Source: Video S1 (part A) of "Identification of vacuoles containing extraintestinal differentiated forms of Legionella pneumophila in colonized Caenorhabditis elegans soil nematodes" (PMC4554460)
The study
The authors feed Caenorhabditis elegans soil nematodes on live Legionella pneumophila, a bacterium that normally lives inside freshwater protozoa, and use live microscopy and electron microscopy to ask where in the worm the bacteria are found and what form they take.

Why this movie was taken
It is part of the live look at tissues and fluids outside the gut lumen early in colonization. A wild-type (N2) worm, fed live L. pneumophila strain Lp02 and filmed 2 days after feeding began, was anaesthetised with levamisole on an agarose pad. Imaging is DIC (transmitted light, grey), with no fluorescent marker; contrast comes from the structures themselves. Single panel. Printed labels: I, intestine; E, embryo; G, gonad. A white arrow marks the place of interest, in the pseudocoelomic (body) cavity beside the intestine. Scale bar 5 µm if this is part A, which the wide view suggests. No clock is printed and the frame interval is not stated.

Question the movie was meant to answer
What is present in the body cavity next to the intestine at this stage, what does it look like, and does anything in it move?

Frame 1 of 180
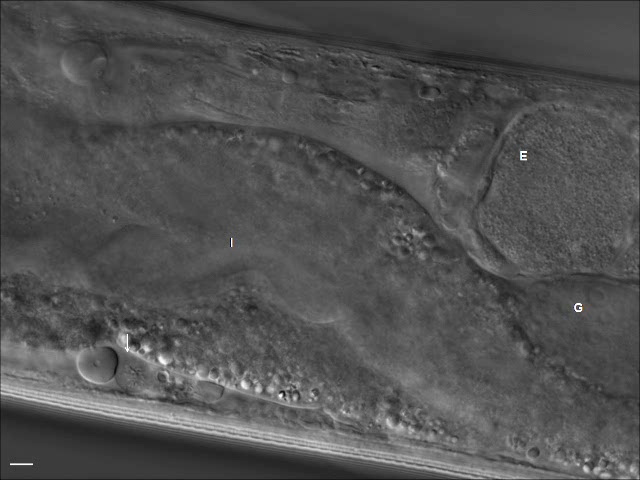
The worm's intestine is a tube of large epithelial cells that digests bacteria in its lumen and stores fat and yolk in granules. Outside its basal surface lies the pseudocoelom, a fluid-filled cavity shared with the gonad and bounded by body-wall muscle, hypodermis and cuticle. Coelomocytes, ovoid cells 10–15 µm across attached to the body-wall muscle, take up material from this fluid by endocytosis (PMC10298762). Ingested bacteria normally stay in the lumen, so the experiment asks whether, after two days on live *Legionella*, anything bacterial lies beyond this barrier, and whether it moves.

The tissues still look intact: intestinal cells keep refractile granules along their basal edge, and the gonad region holds a well-outlined, finely granular embryo. Beside the intestine, at the arrow, the narrow cavity holds a smooth, vacuole-like body about 9 µm across (taking the bar as 5 µm). Its side is flattened and slightly notched against a paler compartment, so it is probably soft and pressed by its neighbour. The compartment contains a star-like cluster about 5 µm across, with one arm nearly 3 µm long and shorter rod-like pieces of about 1 µm. A small vesicle, granular material and a lens-shaped body lie farther along.

The pieces are about the right size for bacteria, but DIC cannot identify them. The compartment could be a *Legionella*-containing vacuole, or just as plausibly part of a coelomocyte holding host granules or debris. One frame cannot show motion.

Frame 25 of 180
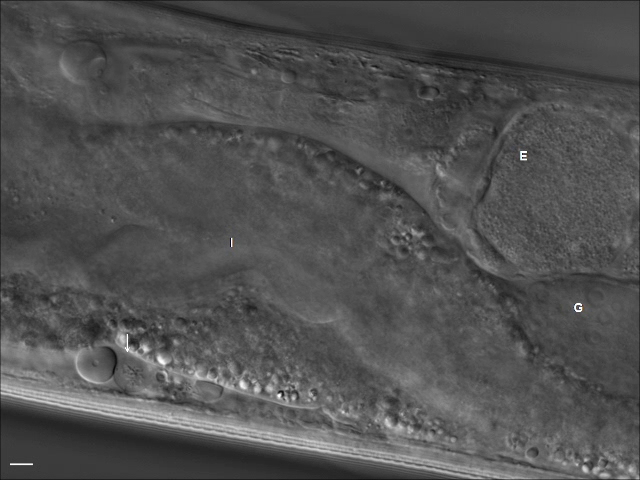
The cluster in the compartment at the arrow is held together: its long arm, central node and short side pieces keep the same layout through this interval. It moves with the vacuole-like body and the vesicle beside it as the worm slides very slightly. Rods free in watery fluid should have changed places, so these are probably stuck to one another, to the wall or to a shared core, unless the interval is extremely short.

Something smaller does move. A speck well under 1 µm becomes distinct in the clear margin between the cluster and the vacuole-like body, and by the end lies against that body's edge. A small shift of this kind fits Brownian jostling in fluid. It could also be a bacterium seen end-on or a host granule, and levamisole, which paralyses the worm's muscle, would not be expected to stop either from moving. Nothing crosses into the open cavity. The cluster's stillness says nothing yet about whether its pieces are alive, or whether they are *Legionella* at all.

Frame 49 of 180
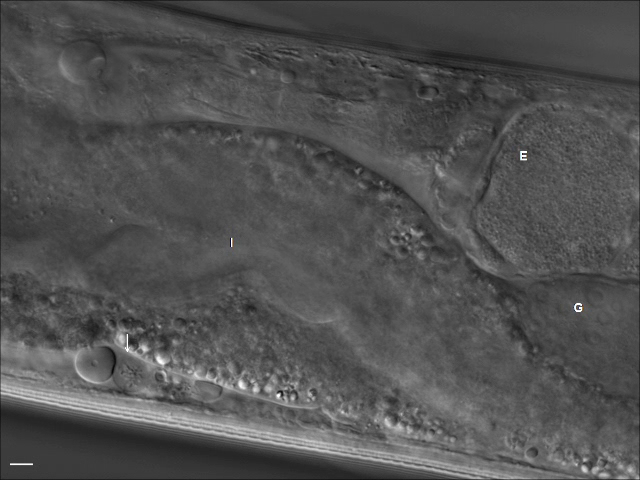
The centre of the cluster stays fixed while loose pieces at its margin move. A dark, rod-like body comes into view on the edge of the cluster facing the vacuole-like body. A rod about 1 µm long on the body-wall side, upright until now, tips over by a few tens of degrees. The small speck in the clear margin keeps shifting by a few tenths of a micrometre. The long arm and node of the star, the vacuole-like body and the neighbouring vesicle keep their form, so movement of the whole animal does not explain these changes.

This suits a clump with a bound core and a few partly free members jostled by thermal motion in the surrounding fluid. The body at the edge may have arrived from above or below, or simply turned into the thin DIC focal plane; its path is not seen. Nothing makes a directed run, so swimming is not demonstrated. *Legionella* held in a vacuole remains possible, but so does granular material inside a coelomocyte. The intestinal edge shows no visible breach in this plane.

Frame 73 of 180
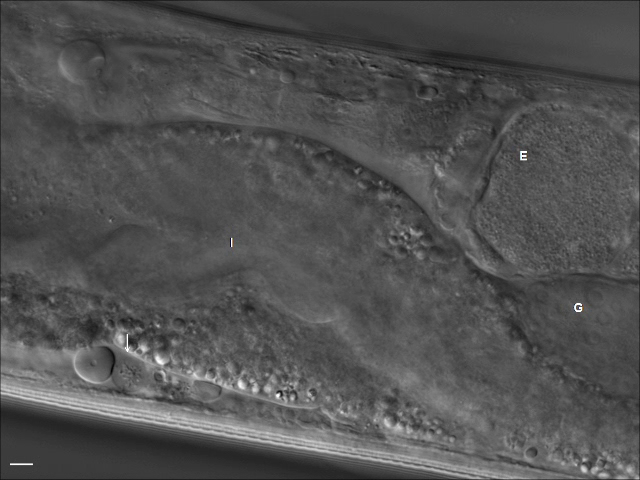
The clump keeps its bound core, and its few loose pieces go on moving. The rod-like body on the edge facing the vacuole-like body stays at its place and becomes more sharply defined, so it is probably settling into focus or being held there. The rod on the body-wall side tips further, then swings partly back toward upright. The speck in the clear margin wanders back and forth without leaving it.

The speck's freedom is informative: the compartment's contents are fluid enough for a small body to move, at least in this margin. That makes a uniformly stiff filling a less likely reason for the cluster's stillness and favours adhesion or tethering. The neighbouring vacuole-like body keeps its smooth, notched outline and small central spot, and the intestine's basal granules hold their arrangement. Nothing is seen fusing, budding or crossing the intestinal edge. Jitter of this kind is not evidence of life, since dead bacteria or host granules would also jostle.

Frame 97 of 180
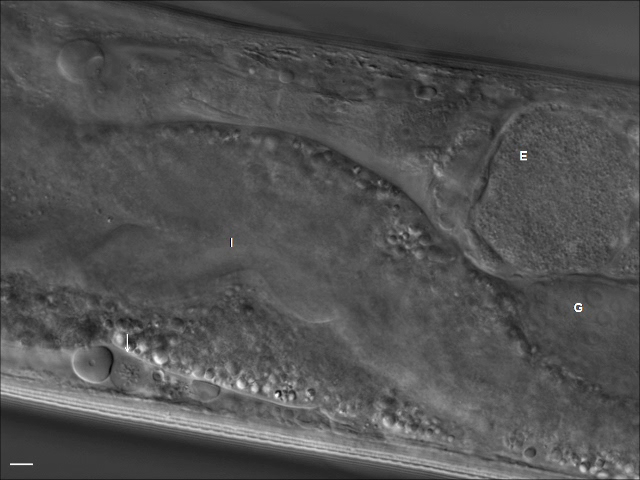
The core of the clump still does not rearrange, but its margin changes. The rod-like body on the edge facing the vacuole-like body, at its sharpest at the start, fades over the interval. The rod on the body-wall side also becomes indistinct by the end. Both probably tilted or moved out of the thin focal plane; neither is seen leaving. In the clear margin the dark speck gives way to a bright one, still shifting from place to place. It is probably the same speck now on the other side of focus, though a second speck cannot be excluded.

These pieces therefore seem to move in depth as well as sideways, as small bodies jostled in fluid would. A slow change of focus through the tissue may contribute, but the neighbouring vesicle looks almost unchanged, so focus alone is an unlikely cause. Growth, directed swimming and escape are not seen. The vacuole-like body keeps its flattened, notched side, and it shifts together with the adjacent granules as the worm slides slightly.

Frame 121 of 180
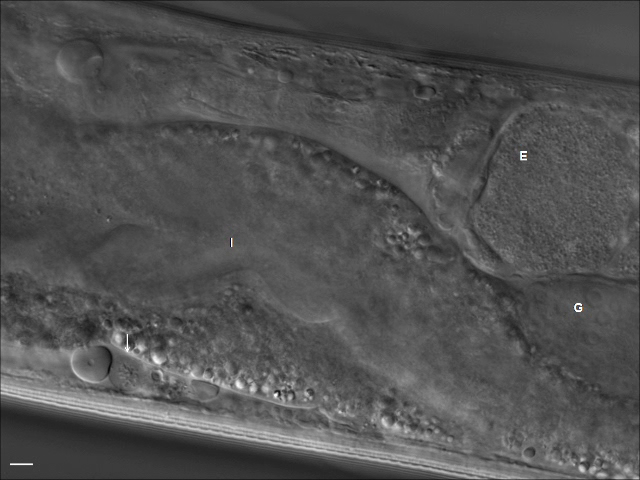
The system did not change direction here. The star-shaped core holds the same layout, and the rod on the body-wall side is again visible, lying obliquely, so it was still there after fading from view. That return supports a tethered or trapped piece tilting in and out of focus. The bright speck shifts in the clear margin and finishes beside the vacuole-like body's edge.

The surrounding tissue offers a useful comparison. The intestinal granules across the cavity keep their arrangement, as expected for organelles held in crowded cytoplasm, and the small spot in the large vacuole-like body stays put, so it is probably attached or an optical feature of that body. The speck and the marginal rod move more freely than these neighbours, while the cluster's core moves little more than they do. A fluid-filled space enclosing a bound clump would behave this way, but this does not show whose space it is: a coelomocyte holding bacteria, debris or host granules remains possible.

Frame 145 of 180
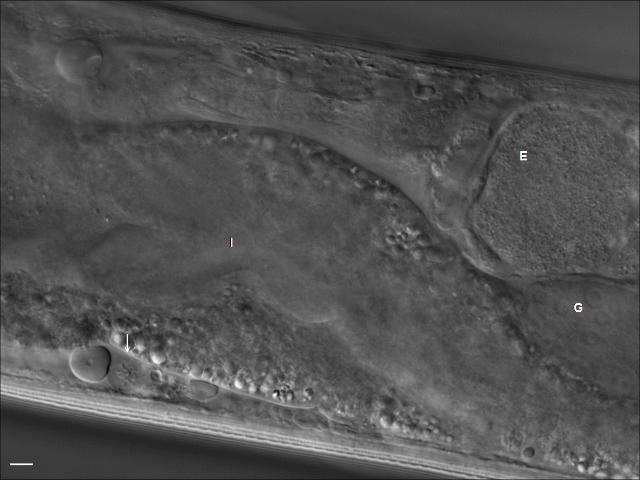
The clump at the arrow keeps its fixed core, and movement is confined to its margin. The oblique rod on the body-wall side is clear for most of the interval and then dims again at the end, as expected if it is rocking through the focal plane. The speck stays close to the edge of the vacuole-like body and is hard to see by the end. Neither swimming nor transport by the host cell's motors is evident, since either should produce at least an occasional directed run.

The vacuole-like body, the rods' compartment, the vesicle farther along and the adjacent intestinal granules slide slightly together. The compartment is therefore probably held among these tissues rather than floating free in the pseudocoelomic fluid, as expected of a vacuole inside a resident cell such as a coelomocyte. A sealed pocket of body cavity would also fit. No growth would be expected if the recording is short, as *Legionella* takes hours to divide, so a constant cluster says nothing about whether the rods are alive.

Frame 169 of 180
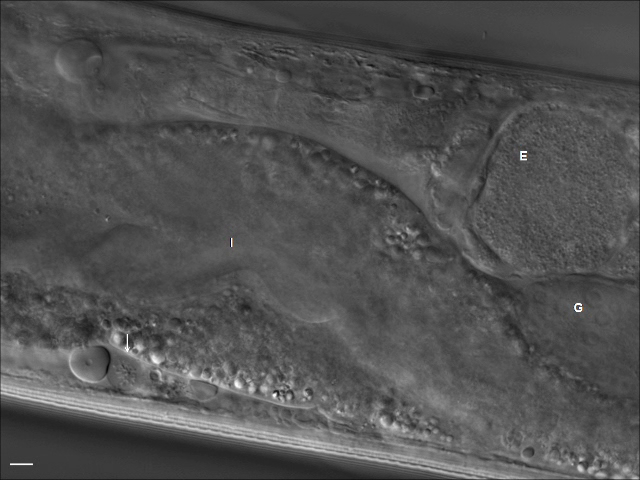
The core of the clump still has its long arm and central node, and the moving pieces stay inside the compartment. The speck reappears in the clear margin, away from the vacuole-like body, and shifts by about 1 µm toward the intestine. That is within the range it has already covered, so it need not be directed. The rod on the body-wall side sharpens once and fades again. Bounded thermal jostling of a few loose pieces around a bound clump remains the simplest account, and nothing shows swimming or escape.

The rest of the worm helps to judge the time covered. Granules deep in the intestine and along its basal edge keep their arrangement, and the gut wall shows no contraction, as expected under levamisole. The embryo's cytoplasm stays evenly granular, with no nucleus or cleavage furrow appearing in this plane. Early *C. elegans* embryos usually divide within tens of minutes, so the recording is probably short, unless the embryo is arrested or its nuclei lie out of focus. The movie therefore supports a small clump with a few mobile members beside an apparently intact intestine, but leaves their identity, viability and route there unresolved.

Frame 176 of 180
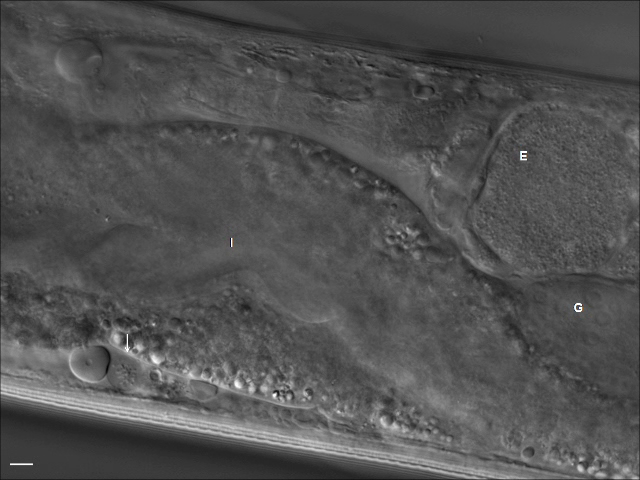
The system did not visibly change over these last few frames. The clump at the arrow keeps the same layout, the speck in the clear margin hardly moves, and the rod on the body-wall side stays faint. This very short stretch adds no new event, and a bound clump with a few thermally jostled pieces is still the simplest reading.

The intestinal cells again serve as the control. Their granule clusters, both deep in the tissue and along the basal edge beside the cavity, keep the same arrangement, so the gut neither contracts nor visibly releases anything into the cavity. This plane shows no breach, but a leak elsewhere, or one that happened earlier in the two days of feeding, would not be seen here. Whether the rods are *Legionella*, and whether a coelomocyte holds them, would need a specific label or electron microscopy.

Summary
The intestine is an epithelial barrier: food bacteria normally stay in its lumen, while its basal side faces the pseudocoelom, where coelomocytes take up material from the fluid. Frame numbers are the only timing. Only about 30 distinct moments are shown, each held for six frames, and the real interval between them is unknown.

At frame 1 the cavity beside the intestine already holds a large, smooth, vacuole-like body against a paler compartment containing a star-like cluster of rods. The cluster's core keeps its layout from frame 1 to 180, changing only slowly. A few pieces at its margin do move: a speck in the clear margin beside the vacuole-like body shifts back and forth from about frame 19; a rod-like body appears at the cluster's edge at about frame 43, is sharpest near frame 75 and has faded by about frame 97; and a rod on the body-wall side tips, fades and returns. This fits thermal jostling of loose pieces around a bound clump. Slow focus change may contribute to the core's gradual change.

The compartment, its neighbours and the intestinal granules slide together by roughly 1.5–1.8 µm, probably as the worm drifts, and each keeps its form. The gut does not contract and the embryo does not visibly divide, so the recording is probably short. No breach, uptake or release is seen in this plane.

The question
The movie answers this partly. Beside the intestine, in the cavity at the arrow, it shows a smooth, flattened, vacuole-like body about 9 µm across (if the bar is 5 µm), a paler compartment with a clump of bacterium-sized rods about 5 µm across, and farther along a vesicle, granular material and a lens-shaped body. All are present in frame 1.

Movement is real but slight: a speck and one or two marginal rods shift by tenths of a micrometre to about 1 µm between moments, while the cluster's core stays in place. No directed swimming is seen. In another recording from this study, the bodies inside a large vacuole beside the gonad change places completely from one moment to the next, so the contents here are much more restrained, if the two were filmed at similar rates.

DIC without a label cannot show whether the rods are *Legionella*, whether they are alive, or whether the compartment is a coelomocyte vacuole.

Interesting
1. The rods radiate from a common centre that never scatters, yet a speck beside them moves in the same compartment. The cluster is therefore probably bound rather than simply embedded in stiff material. It could be bacteria stuck together, perhaps end to end, or crystals, folded membrane or condensed host material. I am confident of the fixed core, but not of its cause. Labelled bacteria, faster imaging with particle tracking, and comparison of live with killed bacteria would test this.

2. The vacuole-like body is flattened against the rods' compartment throughout (frames 1–180). The two together span about 17 µm, and the row reaching to the lens-shaped body about 32 µm, whereas a coelomocyte is 10–15 µm across (PMC10298762). One coelomocyte could hold part of this row but probably not all of it, unless swollen. Confidence is low to moderate. A coelomocyte membrane marker, an endocytic tracer and worms lacking coelomocytes would show whose structures these are.

3. A similar-sized round body with a crescent-like inclusion lies near the opposite body wall from frame 1 to 180, and this study's recording of a worm fed ordinary *E. coli* also shows smooth round bodies beside the gonad. Such bodies are therefore not by themselves a sign of infection. Yolk is one guess: it forms droplets in the young adult pseudocoelom, though mostly under 5 µm (PMC9649609). I am confident the bodies are there, but not of their identity. A yolk marker, focal stacks and counts in infected and control worms would test this.

